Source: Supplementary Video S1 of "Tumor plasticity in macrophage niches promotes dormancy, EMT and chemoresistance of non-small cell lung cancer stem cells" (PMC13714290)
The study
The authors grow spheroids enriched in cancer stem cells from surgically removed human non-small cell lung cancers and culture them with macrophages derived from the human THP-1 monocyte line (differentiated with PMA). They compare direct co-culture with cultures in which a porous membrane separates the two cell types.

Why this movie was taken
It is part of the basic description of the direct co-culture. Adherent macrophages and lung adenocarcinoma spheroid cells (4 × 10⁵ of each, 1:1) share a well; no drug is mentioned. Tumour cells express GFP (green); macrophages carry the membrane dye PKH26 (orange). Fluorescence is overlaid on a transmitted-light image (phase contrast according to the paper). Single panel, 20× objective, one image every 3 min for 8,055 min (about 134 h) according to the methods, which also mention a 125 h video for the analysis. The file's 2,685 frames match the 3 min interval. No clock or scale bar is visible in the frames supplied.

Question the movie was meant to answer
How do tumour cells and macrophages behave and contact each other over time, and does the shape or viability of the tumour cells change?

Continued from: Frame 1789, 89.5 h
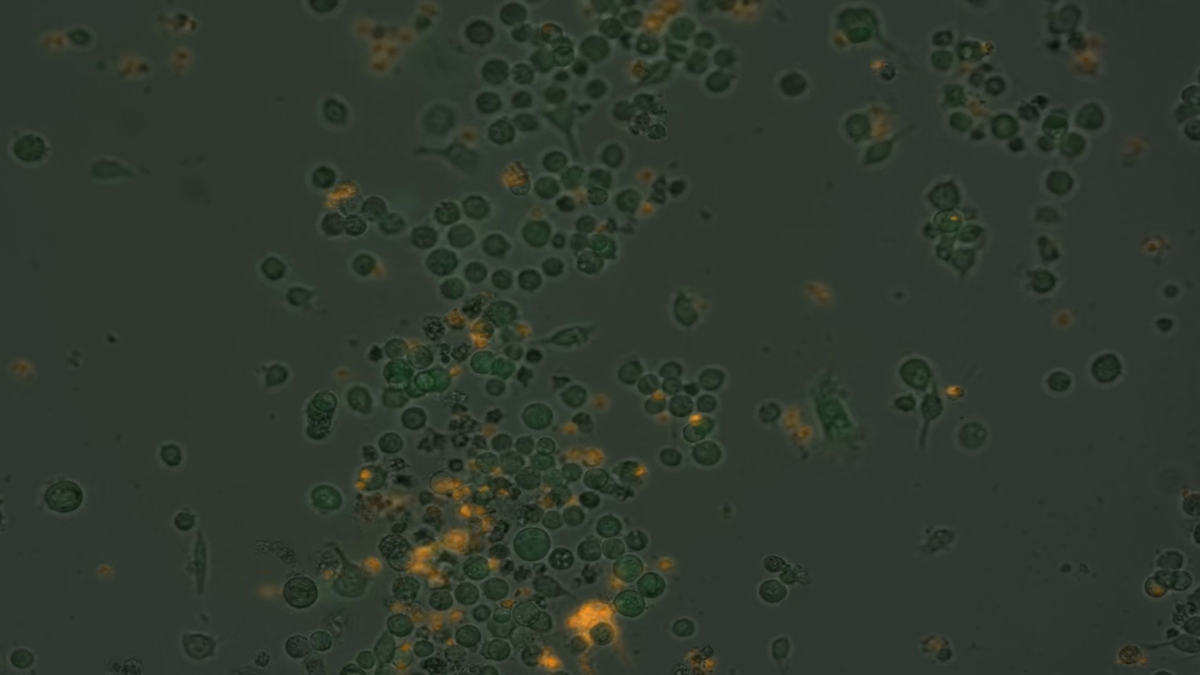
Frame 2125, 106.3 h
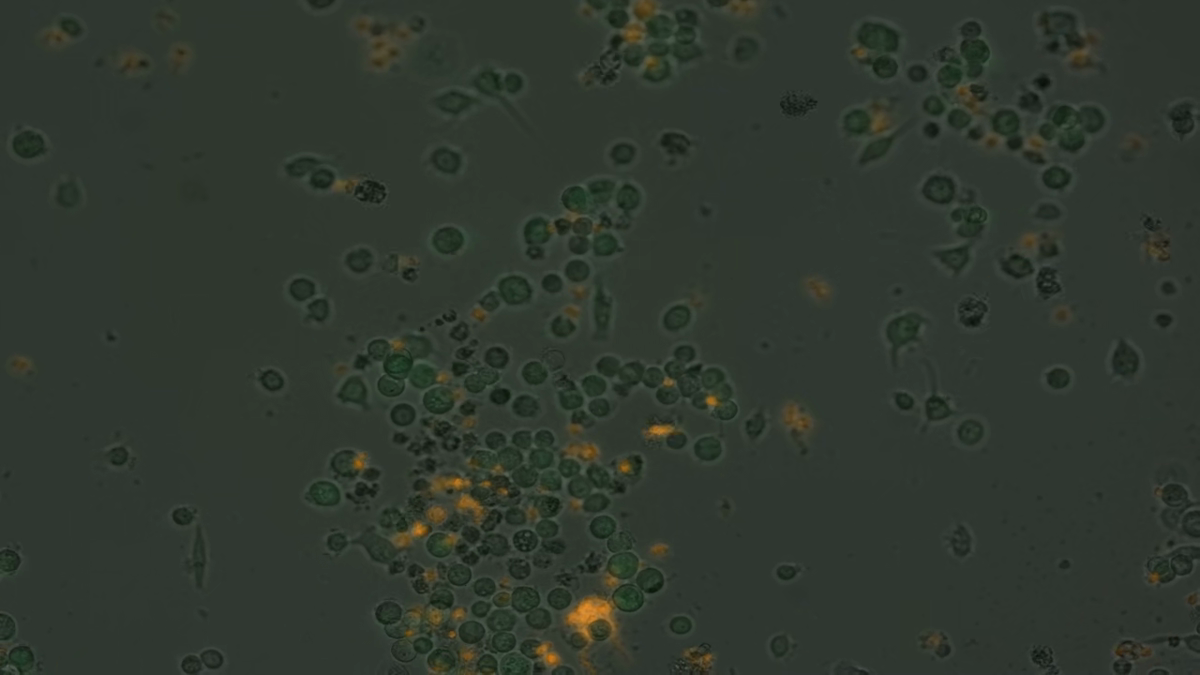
The anchored cells cycle between rounding and spreading, and one loses its hold. The spread GFP-positive cell at the lower right narrows by 92 h and by 93.8 h is a bright sphere, since rounding thickens a cell. It sits beside the PKH26 material until 95.0 h, then floats free: a sphere of the same size and GFP drifts several cell diameters upward at 95.3 h, lies near the top at 95.5 to 96.3 h and is gone by 96.5 h. It therefore probably detached intact, without lysis or engulfment; loosening during an unfinished mitosis remains possible. The PKH26 material stays put without gaining obvious GFP. Its former neighbour spreads, moves upward and extends processes.

In the centre, the spindle cell rounds by 92 h and elongates again by about 101 h, so elongation remains reversible. More angular and spindle cells now appear at the right, some beside PKH26 material.

The upper part of the band thins gradually, its covered area falling from about half to under a third between 90 and 100 h, mostly through drift. Dark granular, probably dead cells are more noticeable, yet a GFP-positive cell touching the lower-edge PKH26 mass stays round and intact for 17 h, so close proximity is not rapidly lethal.

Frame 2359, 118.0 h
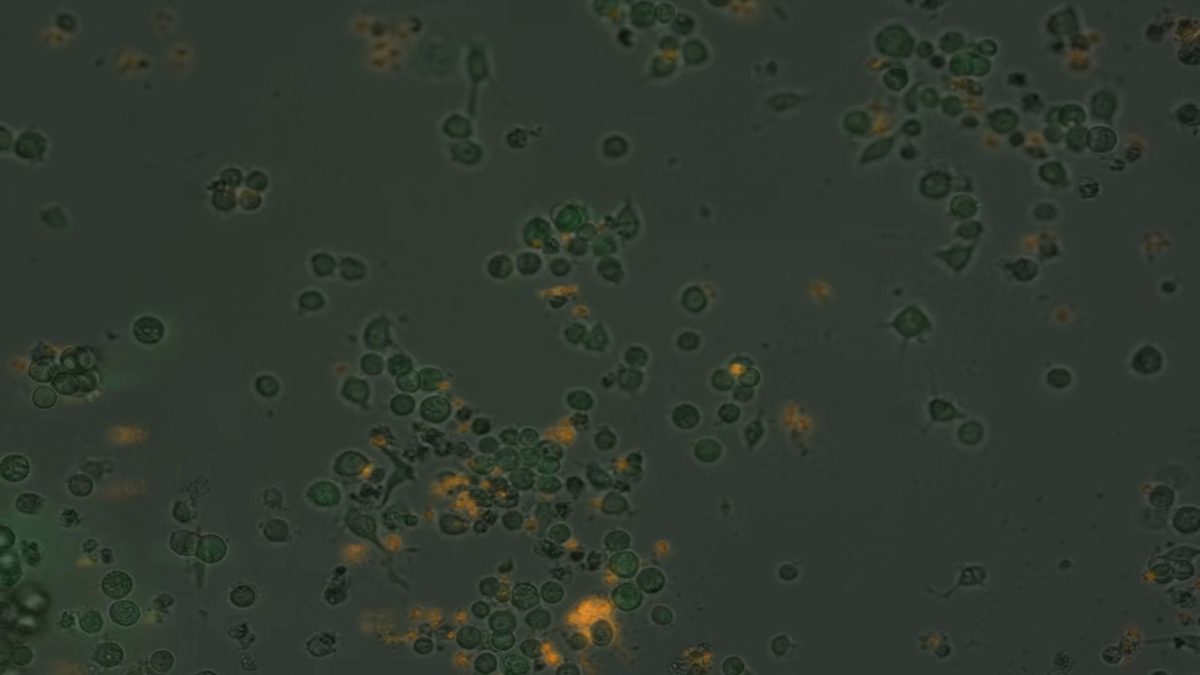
Attached cells spread further while weakly held ones leave. At the left margin of the band, a flat, angular cell draws out a long, forked tail by 114 to 116 h, and by 118 h a branched cell appears above it where granular clumps lay. Both probably show adhesion and actin-driven protrusion. Their weak GFP leaves identity open, more so because both labels have dimmed since the start: they could be tumour cells becoming mesenchymal-like or macrophages with diluted dye. The upper forked cell also elongates, its process reaching toward two round neighbours. By contrast, the central spindle rounds up again in place by 107.3 h, and a GFP-positive cell at the right shortens its long process, so elongation is still not a one-way change.

The band's upper part clears stepwise from about 112 h. A rosette around a PKH26 spot persists to 116.5 h and is gone at 117.0 h. A four-cell cluster with a PKH26 spot at its centre drifts past just then, so the rosette probably let go intact, still joined to its PKH26 body. Little debris remains, again favouring drift over killing. A GFP-positive cell beside the lower-edge PKH26 mass stays intact, while new round-cell clusters enter from the left.

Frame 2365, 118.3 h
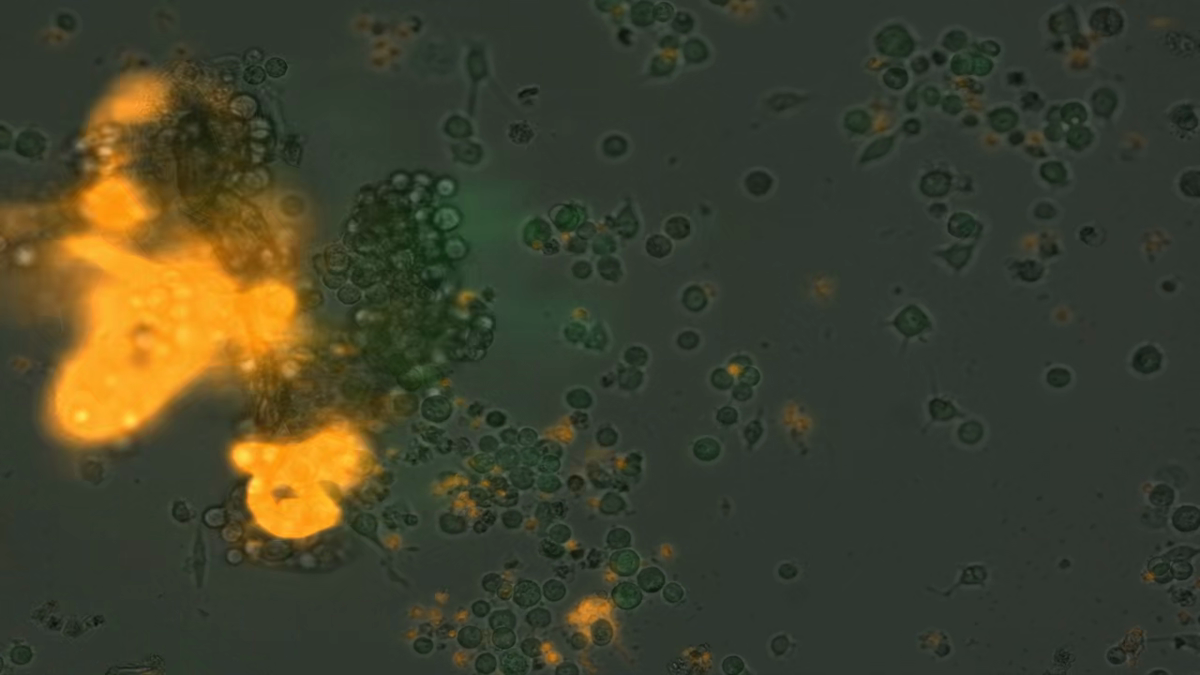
The largest mixed aggregate so far is carried over the left side within about 15 minutes, again far too fast for growth or crawling. PKH26-rich lobes are joined through dark, streaky material to a heap of dozens of round cells, with diffuse GFP beside it, probably from tumour cells above focus. The brightest PKH26 area covers about 8% of the field, against 5% at 30 h and 2% at 22 and 66.6 h. Rounded bodies within the lobes suggest packed cells rather than debris alone, but the saturated signal hides whether they are living macrophages, dye-stained tumour cells or both. Such clumps probably mature elsewhere in the well as spheroid-like tumour-macrophage assemblies.

The round-cell clusters that had just entered from the left are mostly gone or hidden, so they were probably loose cells in the same flow. Anchored cells resist: the cell with the forked tail stays at the aggregate's edge, and a lower-left spindle remains after the round cells beside it leave. The lower-edge PKH26 mass and its GFP-positive neighbours also persist. No new death is evident, though much of the left is hidden.

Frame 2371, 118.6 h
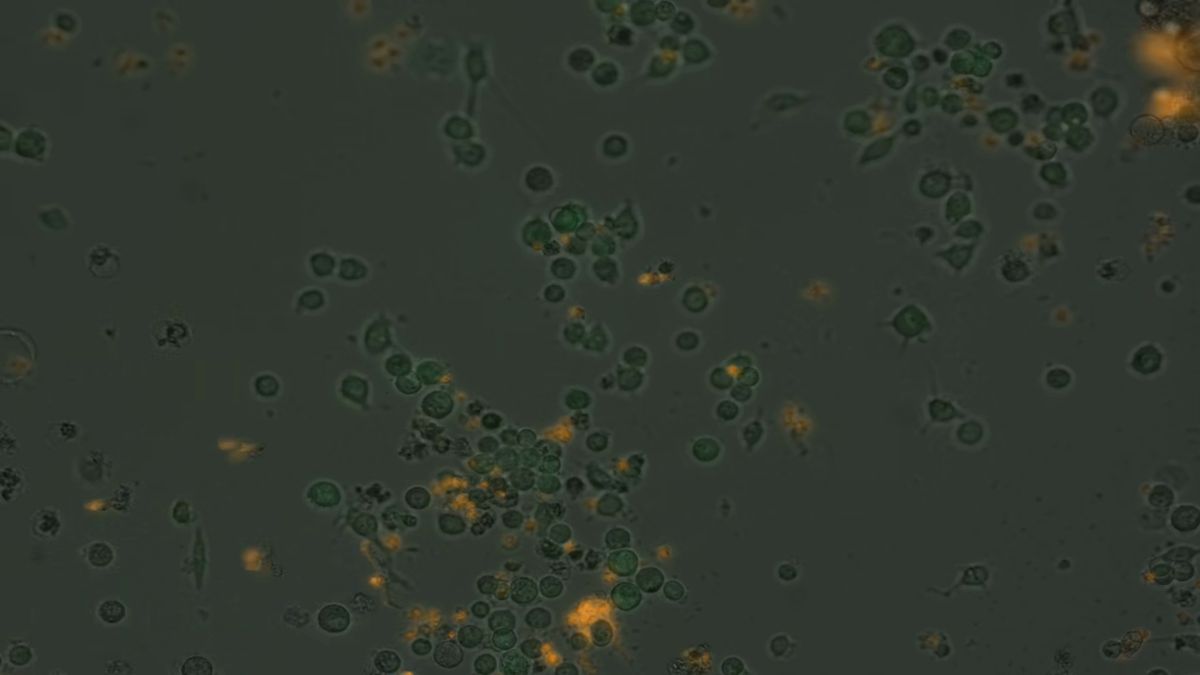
The largest mixed aggregate was not anchored either: within about 15 minutes it has left the left side, while PKH26-rich material with round cells appears at the upper right edge. This could be the same clump crossing the field or a separate one. Its lobes and cell heap leave together, so internal cohesion again outweighs grip on the dish.

It leaves a sparse wake, less than the passage at 22 h, which filled the band. Scattered round cells, loose PKH26 fragments and dark granular cells now lie in areas that were open before, so they were shed or carried in. Some granular cells sit inside pale, swollen outlines, suggesting late death with failing membranes. These cells must have been dying before this passage, and PKH26 contact is not shown as the cause.

Where the aggregate had lain, intact GFP-positive cells line the band's margin, some angular and probably attached. The forked-tail cell keeps its place with PKH26 fragments now beside it, and the lower-left spindle is unchanged.

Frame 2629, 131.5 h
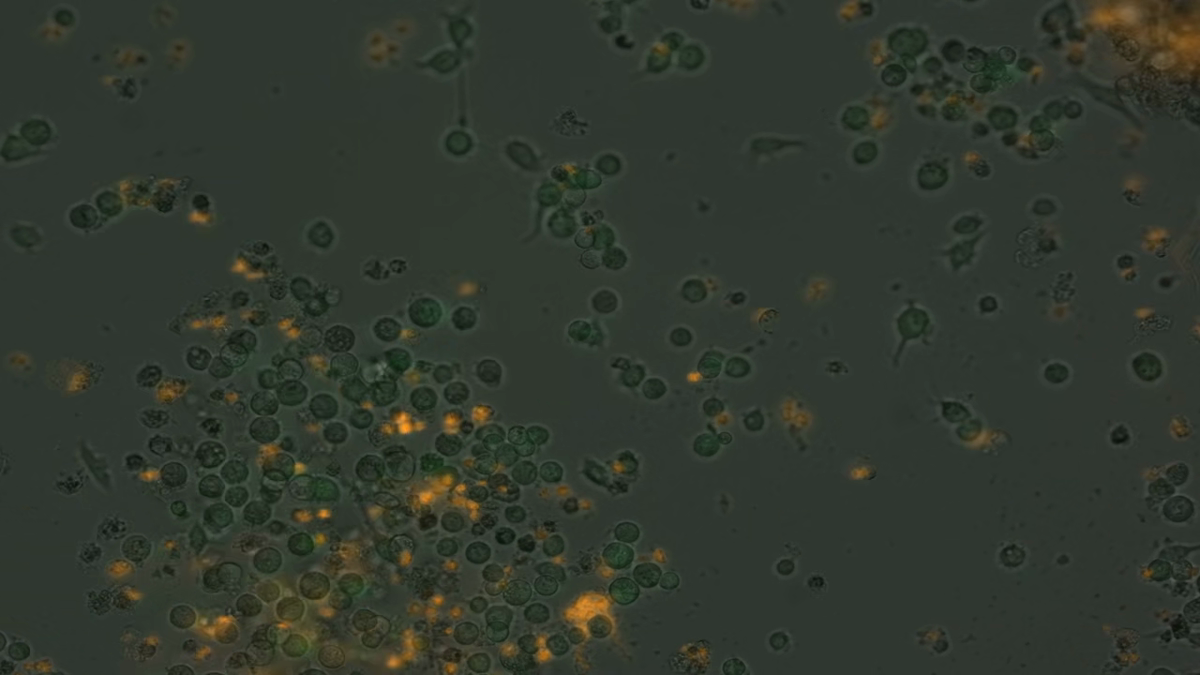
The loose population is resupplied, cleared and resupplied again, while anchored cells hold and extend. Round cells and PKH26 fragments gather at the lower left by 122 to 126.5 h, mostly leave by 127 h, then arrive in dozens between 130 and 131.5 h. Drift, not division, explains that speed.

A mixed aggregate at the upper right stays nearby this time. From about 124 h its PKH26-rich part swings into the field and back to the edge again and again, reaching farthest around 127 to 131 h. Repeated return suggests that it is tethered outside the view or caught in a slow eddy. Swollen, granular and probably dead cells lie around its path, but an angular pair there is intact afterward.

On the right, a GFP-positive cell with short spikes extends a stout process downward by 125 h and keeps it. Below it, a round GFP-positive cell is touched by drifting PKH26 material at 124 and again at 131.5 h without visible damage. The upper forked cell still reaches a round GFP-positive neighbour through one long, straight process, while that neighbour separates from its angular partner. These contacts suggest continuing adhesion and viability, whereas local killing remains unproven.

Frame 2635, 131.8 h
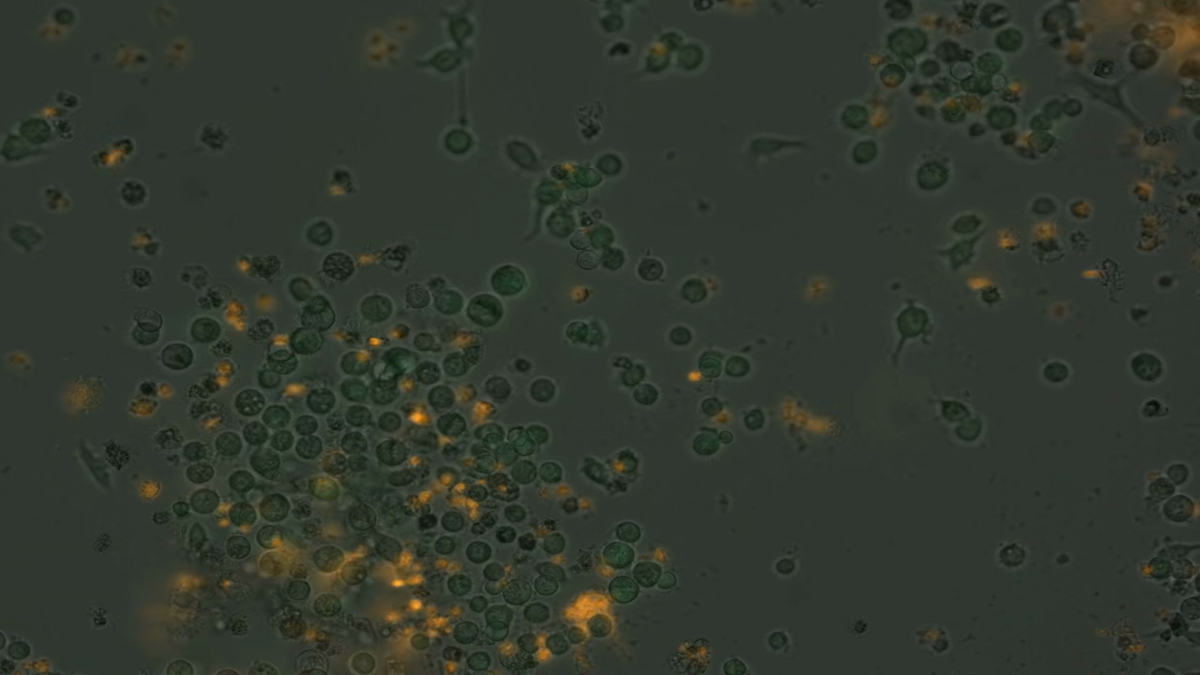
The loose part of the co-culture turns over again, while attached cells hold. At the lower left, most of the round cells and PKH26 fragments are shuffled or replaced within about 15 minutes, and diffuse PKH26 material, probably a clump above focus, spreads over the lower margin. Granular, probably dead cells scatter across the upper left. Such rapid exchange again means flow, not division or a burst of killing.

Within the heap, a small GFP-positive cell and the spindle-shaped cell below it stay put, as does the heap's right edge, so anchored cells lie beneath the drifting ones. One round cell shows GFP and PKH26 together, but the haze of dye there makes overlap likelier than proven dye transfer.

On the right, the GFP-positive cell that had gained PKH26 material loses it and remains intact, so that contact was superficial. The aggregate at the upper right thins, exposing round cells and a branched, anchored cell. The forked cell keeps its process on its round neighbour.

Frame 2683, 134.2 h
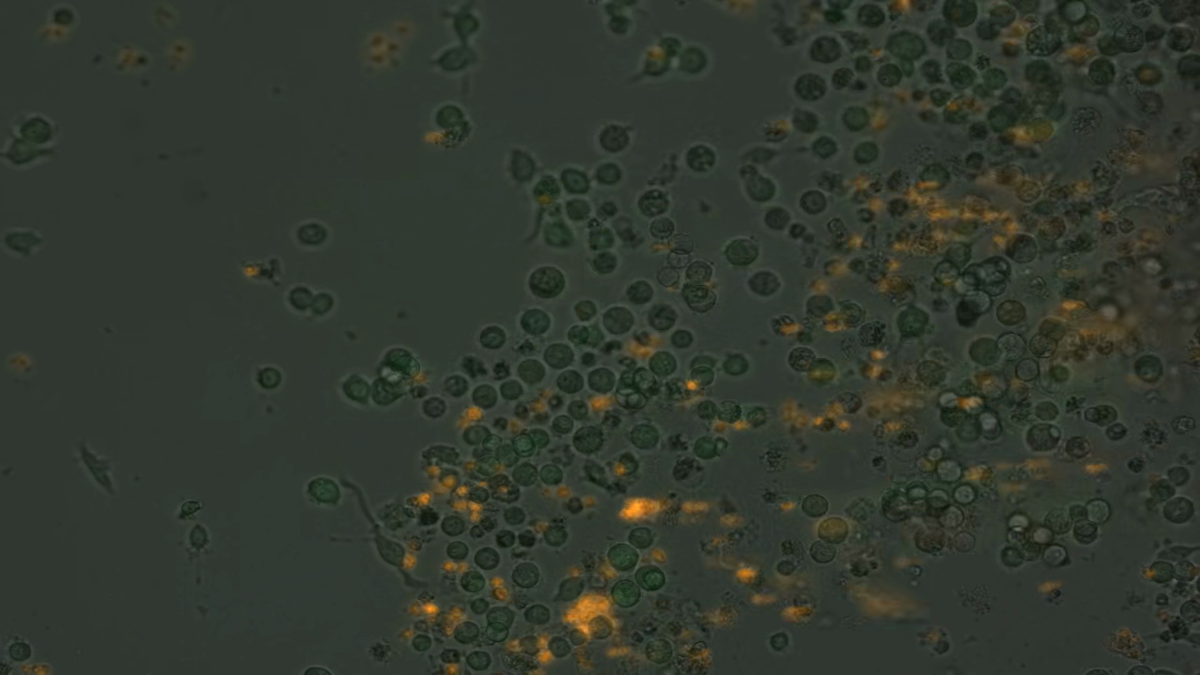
The loose population relocates once more, and its departure confirms which cells were anchored. The heap drifts off the lower left and across the centre over about two hours, exposing the GFP-positive cell and the spindle-shaped cell below it, which has a long, curved process, close to where they lay beneath it. The lower-edge PKH26 mass also holds.

A bright PKH26-rich aggregate swings over the right side at about 133.3 h and is gone within 0.4 h, but round cells, dye fragments and granular, probably dead cells now fill that area. They were shed or carried in, so neither division nor a burst of killing is needed. The GFP-positive cell with the stout process is last clear before they bury it.

The upper forked cell's straight process shortens as its round neighbour moves nearly one cell diameter toward it between 131.8 and 132.8 h. The drifting heap sweeps against that cell in the same hour, so it was probably pushed, with the process merely slackening or retracting; active pulling is not shown. PKH26-bearing granular material remains on the cell, which stays intact. At the end many tumour cells remain round and intact, spreading is limited to a few anchored cells, and macrophage-caused death is unproven.

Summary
Tumour cells and macrophages here form two populations: a few cells that grip the dish and many that grip each other better than the dish. At the start, round GFP-positive cells, angular weakly labelled cells and small PKH26 bodies already lie close together. Settling cells fill the centre by 8 to 11 h. Drift then repeatedly reshuffles the loose cells. Mixed tumour-PKH26 aggregates cross at about 22, 30.3, 66.6 and 118.3 h, each gone within an hour, and others reach the edges at 8, 52 and 77.5 h and repeatedly after 124 h. Some refill the band with cells, as at 22 h; the band's upper part thins after 90 h. One GFP-positive cell crawls in by 10 h, extends a long process at 25 to 36 h, contracts, migrates about seven cell diameters between 56 and 82 h, rounds up at 93.8 h and probably floats off intact by 96.5 h. Other cells alternate between round and spindle shapes, with more angular and branched ones after 100 h. Some long-lived contacts end by detachment, including a PKH26 body fixed from about 11 to 68 h. By 134.2 h many tumour cells remain round and intact among granular, probably dead cells.

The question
The movie answers this partly. Contacts range from brief touches to one lasting the whole recording: a GFP-positive cell stays round and intact beside the lower-edge PKH26 mass from 0.0 to 134 h, so proximity is not rapidly lethal. Engulfment is not resolved. Shape change occurs in a minority of attached cells and is often reversible (53 to 59, 89.5 to 107 h). Many of these cells are weakly labelled, and both labels dim with time (the lower-edge mass loses at least a third of its signal), so a stable mesenchymal-like change in tumour cells is not shown. Granular cells are present from 0.0 h and persist, but cells are imported and exported throughout. Without a viability dye, a tumour-only control or a fixed population, neither the death rate nor a macrophage effect can be measured.

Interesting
1. Tumour cells and PKH26-rich material form cohesive, poorly anchored aggregates, the largest at 118.3 h. Lung cancer lines and PMA-treated THP-1 macrophages do form mixed spheroids in other work (PMC10742261), and macrophages could be acting as a core here. Mixed composition is fairly certain; living macrophages at the core are not. Confocal imaging with CD45, EpCAM and a death dye would test this, with dye-only and tumour-only controls.

2. The lower-edge PKH26 mass may be a lasting niche. The same large GFP-positive cell can be followed beside it without a jump from 17 h to the end, and the mass sends two thin, dye-labelled branches around a second round cell from about 6 h onward without consuming it. Branching suggests attached macrophages, but that they support their neighbours is a guess. Nuclear labels, then ablating the mass or substituting dead macrophages, would separate support from simple adhesion.

3. A straight process shortened as a round neighbour moved toward its owner, around 131.8 to 132.8 h. A contractile tether could do this, but a drifting heap pressed on the neighbour in the same hour, so pushing is the likelier cause. Imaging F-actin with and without blebbistatin in a flow-free chamber would separate the two.

